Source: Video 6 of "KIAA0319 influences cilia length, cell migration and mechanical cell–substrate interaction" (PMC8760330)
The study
The authors use CRISPR-Cas9n to knock out KIAA0319, which encodes a transmembrane protein, in human RPE1 retinal pigment epithelial cells, and compare cilia, migration and mechanical forces with wild type.

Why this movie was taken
It gives further examples of fine force patterns in knockout (Ex6KO) cells. Cells sit on a soft elastic micro-cavity (effective stiffness 6 kPa) whose deformation is read optically (ERISM). Three cells, one per row. Left: phase contrast, a single still image. Middle: map of substrate displacement, colour scale -600 to 600 (unit not printed, probably nm); negative values (purple to black) are downward indentation, positive values (yellow to white) upward pulling. Right: the same map after Fourier filtering, which removes broad deformation to show fine detail, scale -30 to 10; red is pulling up, green to blue pushing down. No fluorescent marker. One map every 2 min, 0 to 42 min. Scale bars 20 µm.

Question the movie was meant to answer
Where does each knockout cell push and pull on the substrate, at broad and fine scale, and how do these patterns behave over time?

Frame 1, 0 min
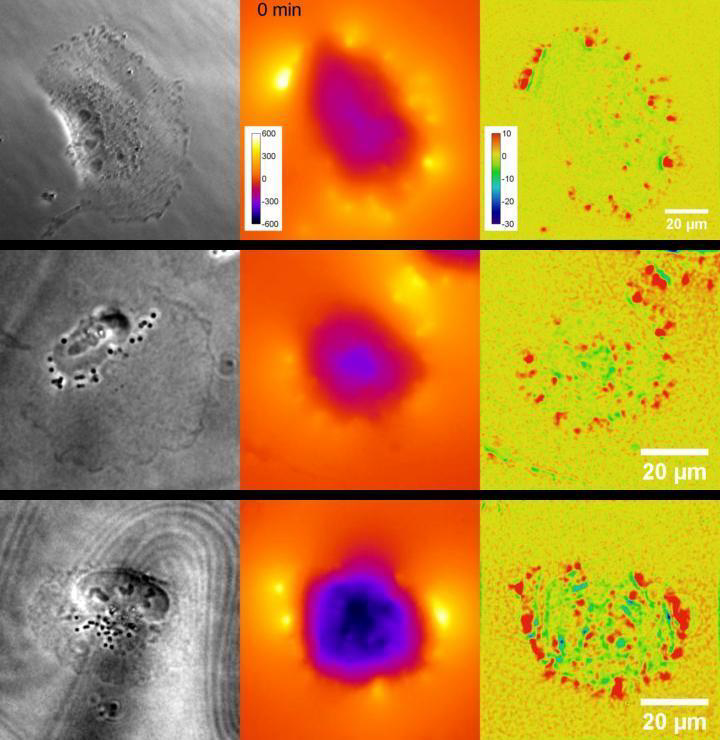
Each of these three KIAA0319-knockout RPE1 cells is an adherent epithelial cell gripping a soft elastic substrate. In such cells, myosin II tensions actin stress fibres, and integrin-based focal adhesions pass that tension to the substrate. Other migrating cells also pull up at their ends and push down under their centre (PMC3762859). Fibres arching over the nucleus may press it down, or the contractile network beneath may buckle the soft surface, as proposed for monocytes (PMC9189428). KIAA0319 is a transmembrane protein; the experiment asks where cells lacking it push and pull, and how stable those sites are. With no wild-type cell here, the movie cannot show what the knockout changed.

All three cells are already spread and under tension, each indenting the substrate beneath its body and pulling at scattered peripheral points. The broadly spread top cell indents only to about -250, yet makes the strongest single pull, near +550 at one edge. The more compact bottom cell presses to about -550 and pulls to between +450 and +510 on opposite flanks. Filtering resolves rim pulls into small spots, some with a pushing band just inward, probably focal adhesions tilted by inward-pulling fibres. The middle and bottom cells also have push and pull spots under their bodies; the authors' legend attributes local vertical forces in these two cells to actin-rich protrusions, though no marker shows them here. Next to the middle cell, a neighbour probably contributes the strong pulls at that border.

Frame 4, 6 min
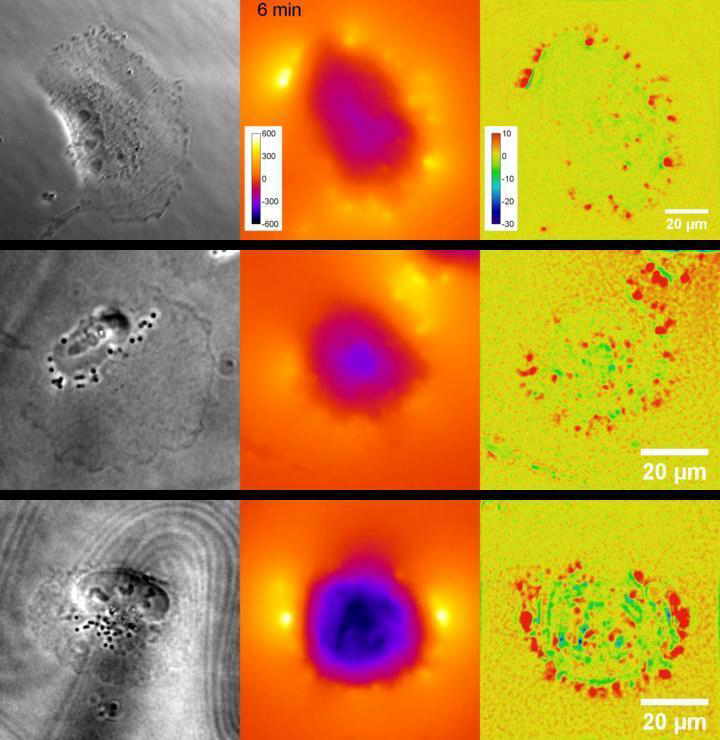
The bottom cell is redistributing its tension among existing anchor points rather than relaxing. Of the two strong pulls on one flank, the one nearer the upper corner fades progressively while its neighbour strengthens, and the opposite flank holds firm; a weaker pull at the lower rim also dwindles. The indentation stays about as deep but changes from squarish to rounder, so compression under the body continues while the corner tethers slacken. An adhesion there may have disassembled, or its stress fibre may have lost tension, with load passing to the adjacent anchor; displacement alone cannot separate these.

At fine scale, the corner pull breaks into smaller spots, and a curved pushing band appears just inside a row of pulls along the lower rim, perhaps where a peripheral actin bundle links several adhesions. Spots beneath the body also rearrange within minutes. The top and middle cells keep their broad patterns, with only some fine spots weakening, such as one at the middle cell's lower rim.

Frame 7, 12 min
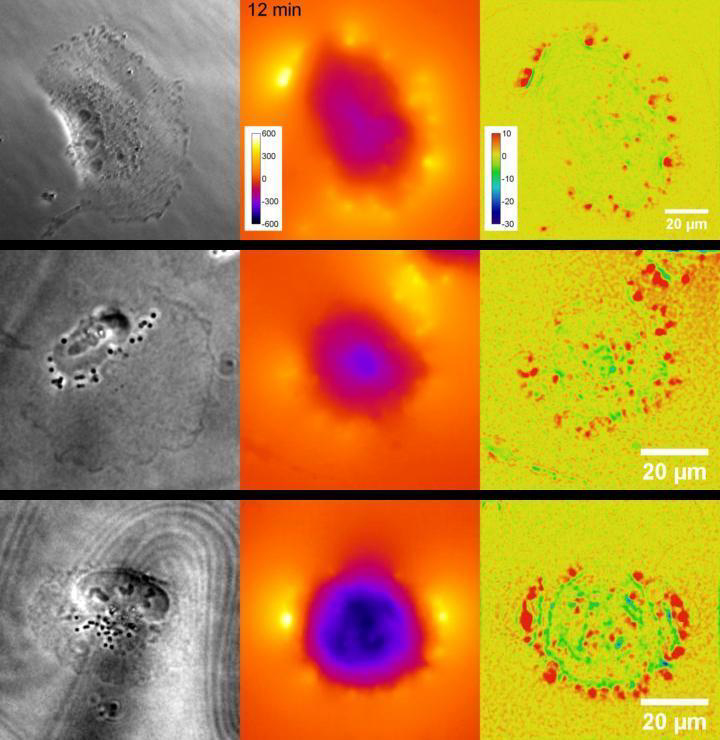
The bottom cell rearranges its grip along one flank while its overall force eases a little. The spots left from the fading upper corner have merged into an elongated chain of pulls running into the dominant anchor, which stays strong. On the opposite flank, however, the peak falls from about 520 to 460 and the strongly pulled area shrinks by more than half. The indentation also becomes slightly shallower, from about -530 to -505, so push and pull drop together, as expected if contraction relaxes briefly.

Next to the faded corner, the border of the indentation draws in by about 2 µm, so compression is leaving the side that lost its tether. The indentation becomes a rounded triangle, broader toward the lower rim. Just inside the chain, curved pushing bands become clearer and run parallel to the rim. This fits adhesions coupled by a contractile actin arc along the edge, though actin is not labelled. The strongest fine push spots under the body also weaken, so these contacts turn over within minutes. The top and middle cells largely retain their rim pulls and indentations, suggesting longer-lived anchorage under steady tension.

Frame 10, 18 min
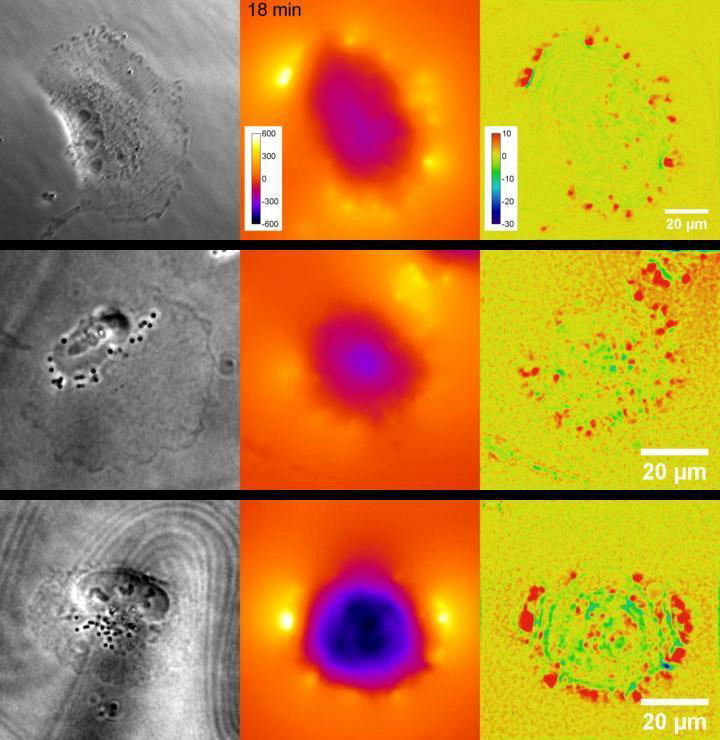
The bottom cell is raising its tension again, recovering about the level it had at the start. The indentation under its body deepens from about -505 to -540, mostly by 16 min, and its darkest zone widens, while the pulls on both flanks strengthen, so the opposite flank's slackening has reversed. Pull and push rising together is what force balance predicts if actomyosin contracts harder between the flanks. More myosin II activity or better-coupled stress fibres could do this, and the maps cannot tell which. The indentation also moves on toward the lower rim, extending there by 1 to 2 µm while its upper border draws in.

The chain on the dominant flank gathers into two thick patches, as small spots below fade. Adhesions there may be growing or clustering under load. Parallel pushing bands persist just inside. The lower rim becomes more scalloped as its corner pull strengthens, suggesting the edge is held between discrete anchors.

The middle cell's push spots beneath its body weaken and its central indentation becomes slightly shallower, from about -320 to -290, although most of its rim pulls remain. The top cell barely changes, so the rise in tension is specific to one cell.

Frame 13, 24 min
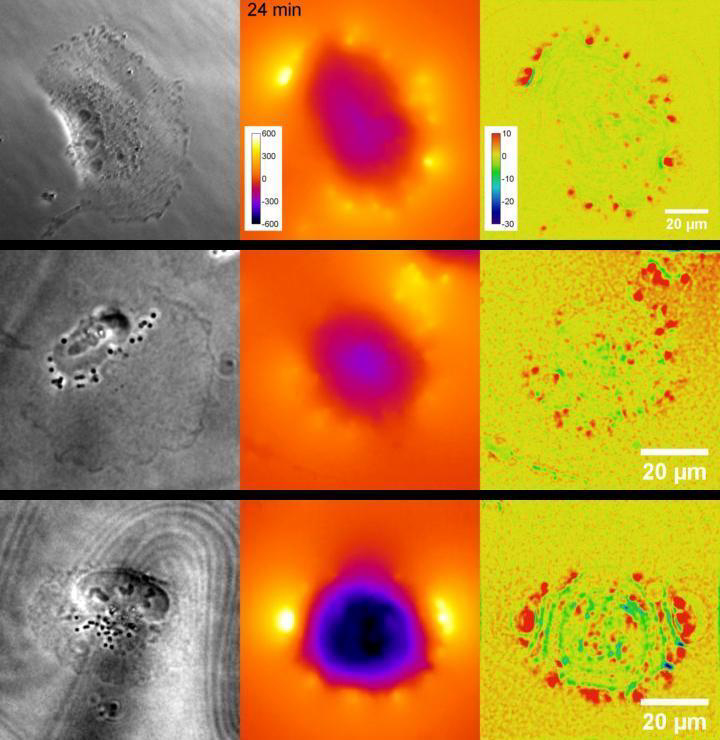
The bottom cell resumes building tension after a pause near 20 min and now exceeds its starting level. The substrate sinks further beneath its body, with a growing core at the limit of the scale. The dominant anchor pulls harder over an area about half as large again, while on the opposite flank the pull lengthens along the rim, probably as more adhesions there take up load. Meanwhile a small pull at the lower corner on the dominant side weakens, so the cell is concentrating force on its two flanks.

At fine scale, pulls reappear just below the dominant anchor, so their earlier fading was temporary turnover rather than permanent loss. Inside that flank, pushing bands form clearer parallel stripes, and long arcs curve around the body. They may reflect contractile arcs or cables aligned with the edge, although filtering can add ripples beside a strong pull.

The middle cell keeps the depth of its indentation, but the pull cluster on the side away from its neighbour breaks into weaker spots. The indentation's centre drifts about 1 µm away from that cluster, so the cell may be loosening this flank and moving its load rather than relaxing. The top cell holds its anchors almost unchanged.

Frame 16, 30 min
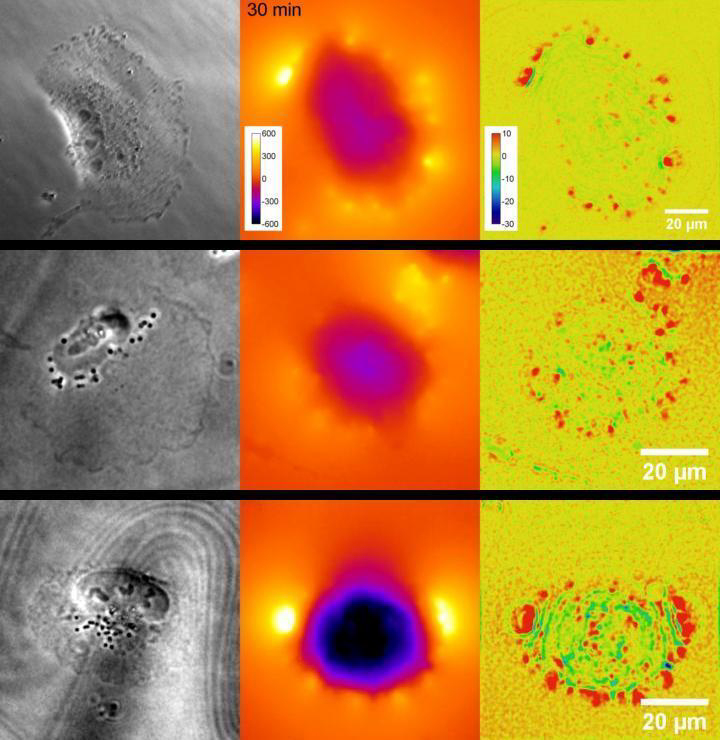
The bottom cell is still contracting harder, and its compression keeps moving toward the lower rim. The scale-limited core grows from a small patch to about 140 µm², roughly a fifth of the strongly indented zone, while the dominant anchor pulls over a larger area, so push and pull again rise together. Further deepening inside that core would be hidden.

Along the upper edge, the outlying pull spots fade and the remaining ones lie closer to the body. The steep indentation border draws inward most on the dominant-flank side, by 1 to 2 µm, while at the lower rim it extends by a similar distance. This fits upper-edge adhesions letting go and the cell retracting there, though with only a still phase image the outline cannot confirm it. Toward the lower rim, the indentation forms a sharper cusp between discrete pulls.

Beneath the body, long pushing bands break into shorter arcs and spots, and pull spots among them occupy more area, perhaps as more of the actin-rich protrusions named in the authors' legend act on the surface. The bands beside the dominant anchor persist, suggesting the flank structures are steadier. The middle cell keeps most of its rim spots as its indentation drifts nearly 1 µm further; the top cell holds its pattern.

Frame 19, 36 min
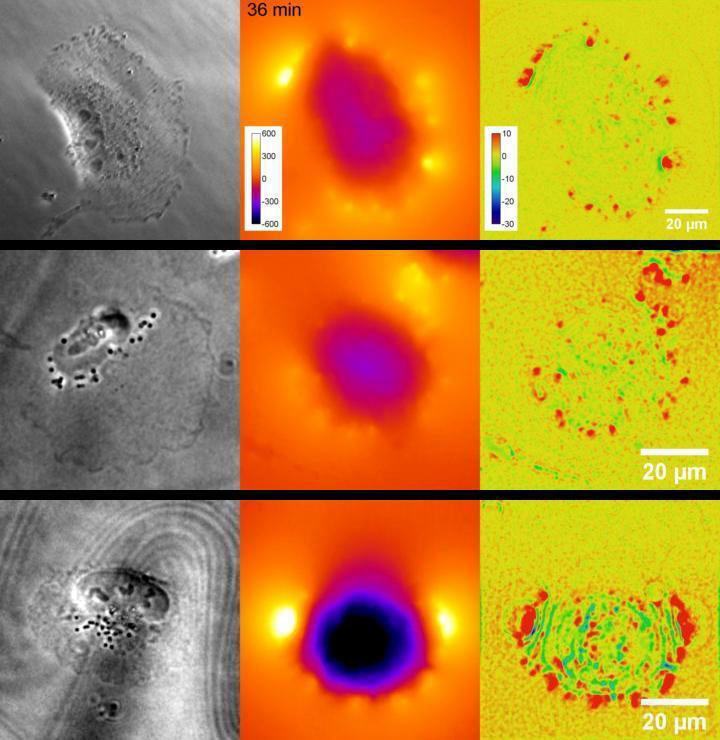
The bottom cell is moving its grip toward the lower rim. The last shallower patches in its core sink to the bottom of the scale, so any further deepening there is hidden. The dominant anchor pulls over an area about a third larger. The opposite flank's long pull shortens and weakens at its upper end, while a separate pull at the lower corner on that side roughly doubles in height. Load is probably passing from the upper adhesions to lower ones along this flank. The lower-corner pull on the dominant side peaks briefly at 32 min and then falls back, so not all lower anchors gain. The indentation's upper border keeps drawing inward, with few pull spots left along it, as the deep zone extends toward the lower rim.

At fine scale, longer pushing stripes lie parallel to both flanks, across the axis between the anchors. They could be transverse actin arcs, but a thin elastic surface squeezed along that axis could also wrinkle this way.

The middle cell keeps its indentation and most rim pulls. The top cell's strongest anchor dips slightly and recovers by 36 min, so its tension stays steady.

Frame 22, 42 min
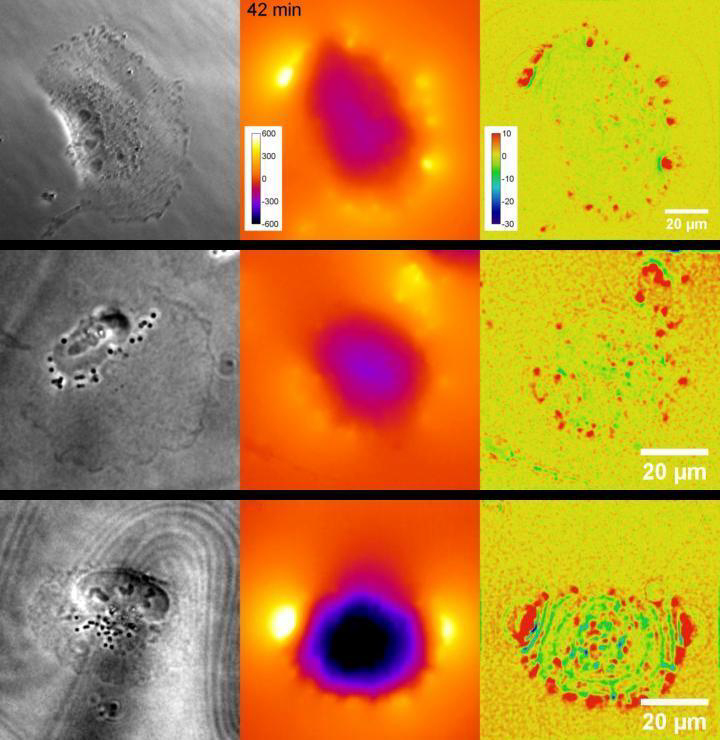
The bottom cell holds strong but lopsided tension, with its dominant anchor steady and its opposite flank yielding. The scale-limited core stays about the same size within its recent fluctuations. The surrounding indentation widens toward the lower corner on the dominant side, while its outer border along the upper edge retreats by about 1 to 2 µm. Fine pulls reappear along the upper rim, but nearer the body than the spots lost earlier, so adhesions are probably re-forming along a withdrawn edge rather than restoring the old one. The dominant anchor's fine pull extends toward the lower rim, whereas the opposite flank's broad pull loses about a third of its area.

Beneath the body, pushing stripes and spots form incomplete concentric rings. Circumferential actin arcs could produce these, but so could surface wrinkling or filtering of the steep indentation, because many stripes run along lines of equal depth and faint rings also surround the flank anchors outside the rim.

The middle cell's pull cluster beside its neighbour thins, and some lower-rim spots weaken. The top cell keeps its main anchors to the end, with only small losses. Across the movie, strong anchors outlast fine contacts, but without wild type this cannot be attributed to KIAA0319 loss.

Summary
Adherent RPE1 cells usually generate traction through myosin II contraction of actin stress fibres, transmitted by focal adhesions. These KIAA0319-knockout cells fit that design: each pulls up at peripheral spots and presses down under its body throughout.

The bottom cell changed most. By 12 min it had lost its upper-corner pull on the dominant flank while the neighbouring anchor strengthened; its opposite flank and indentation eased. Force recovered to about the starting level by 16 min, paused, then rose from 20 to 36 min, when the indented volume was at least a quarter above the start. Clipping at the scale limit hides the true depth. From about 6 min the compressed zone moved steadily toward the lower rim, nearly 6 µm in all, as its upper border drew in. The dominant anchor ended larger and the opposite one narrower.

The middle cell's centre became slightly shallower by 18 min, but its indented volume hardly changed. Its indentation instead moved almost 4 µm away from the flank where pulls broke up, suggesting relocation of load more than relaxation. The top cell kept its main anchors with small losses, consistent with steady tension.

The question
The movie answers the question partly. All maps, starting at 0 min, clearly locate broad pushing under the cell body and pulling at the rim. Filtering resolves the pulls into discrete spots, often with pushing bands just inside. Comparing 0, 12, 24, 36 and 42 min shows strong anchors persisting while smaller spots turn over, and one cell increasing its force.

The maps do not themselves identify the structures responsible; the authors' legend attributes local vertical forces in the lower two cells to actin-rich protrusions. In the companion wild-type movie, cells also make fine push and pull spots, so these are not unique to the knockout. Its three cells pull less high than the strongest anchors here, but three examples per genotype cannot establish what KIAA0319 loss changes.

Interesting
First, the bottom cell's dominant anchor enlarges after its corner neighbour disappears, and compression later deepens (0 to 36 min). Load transfer may reinforce the surviving adhesion. The change is clear, but force eased between these two events, so the mechanism is only moderately likely. Image paxillin or zyxin during ERISM, then cut individual stress fibres with a laser or inhibit myosin II.

Second, pushing stripes in the bottom cell increasingly follow lines of equal depth by 24 to 30 min and form partial rings. They could be transverse actin arcs, surface wrinkles or filter ripples; faint rings around anchors outside the rim favour some filtering or optical contribution. Confidence in any one cause is low. Image labelled actin simultaneously, and filter simulated smooth indentations of equal depth.

Third, the bottom cell's compression moves toward its lower rim throughout (6 to 42 min), while the dominant anchor stays in place and the opposite flank's pull moves down. The nucleus may be moving, or the upper edge may be retracting. The shift is clear; its cause is uncertain. Record phase contrast and a nuclear dye alongside each map.

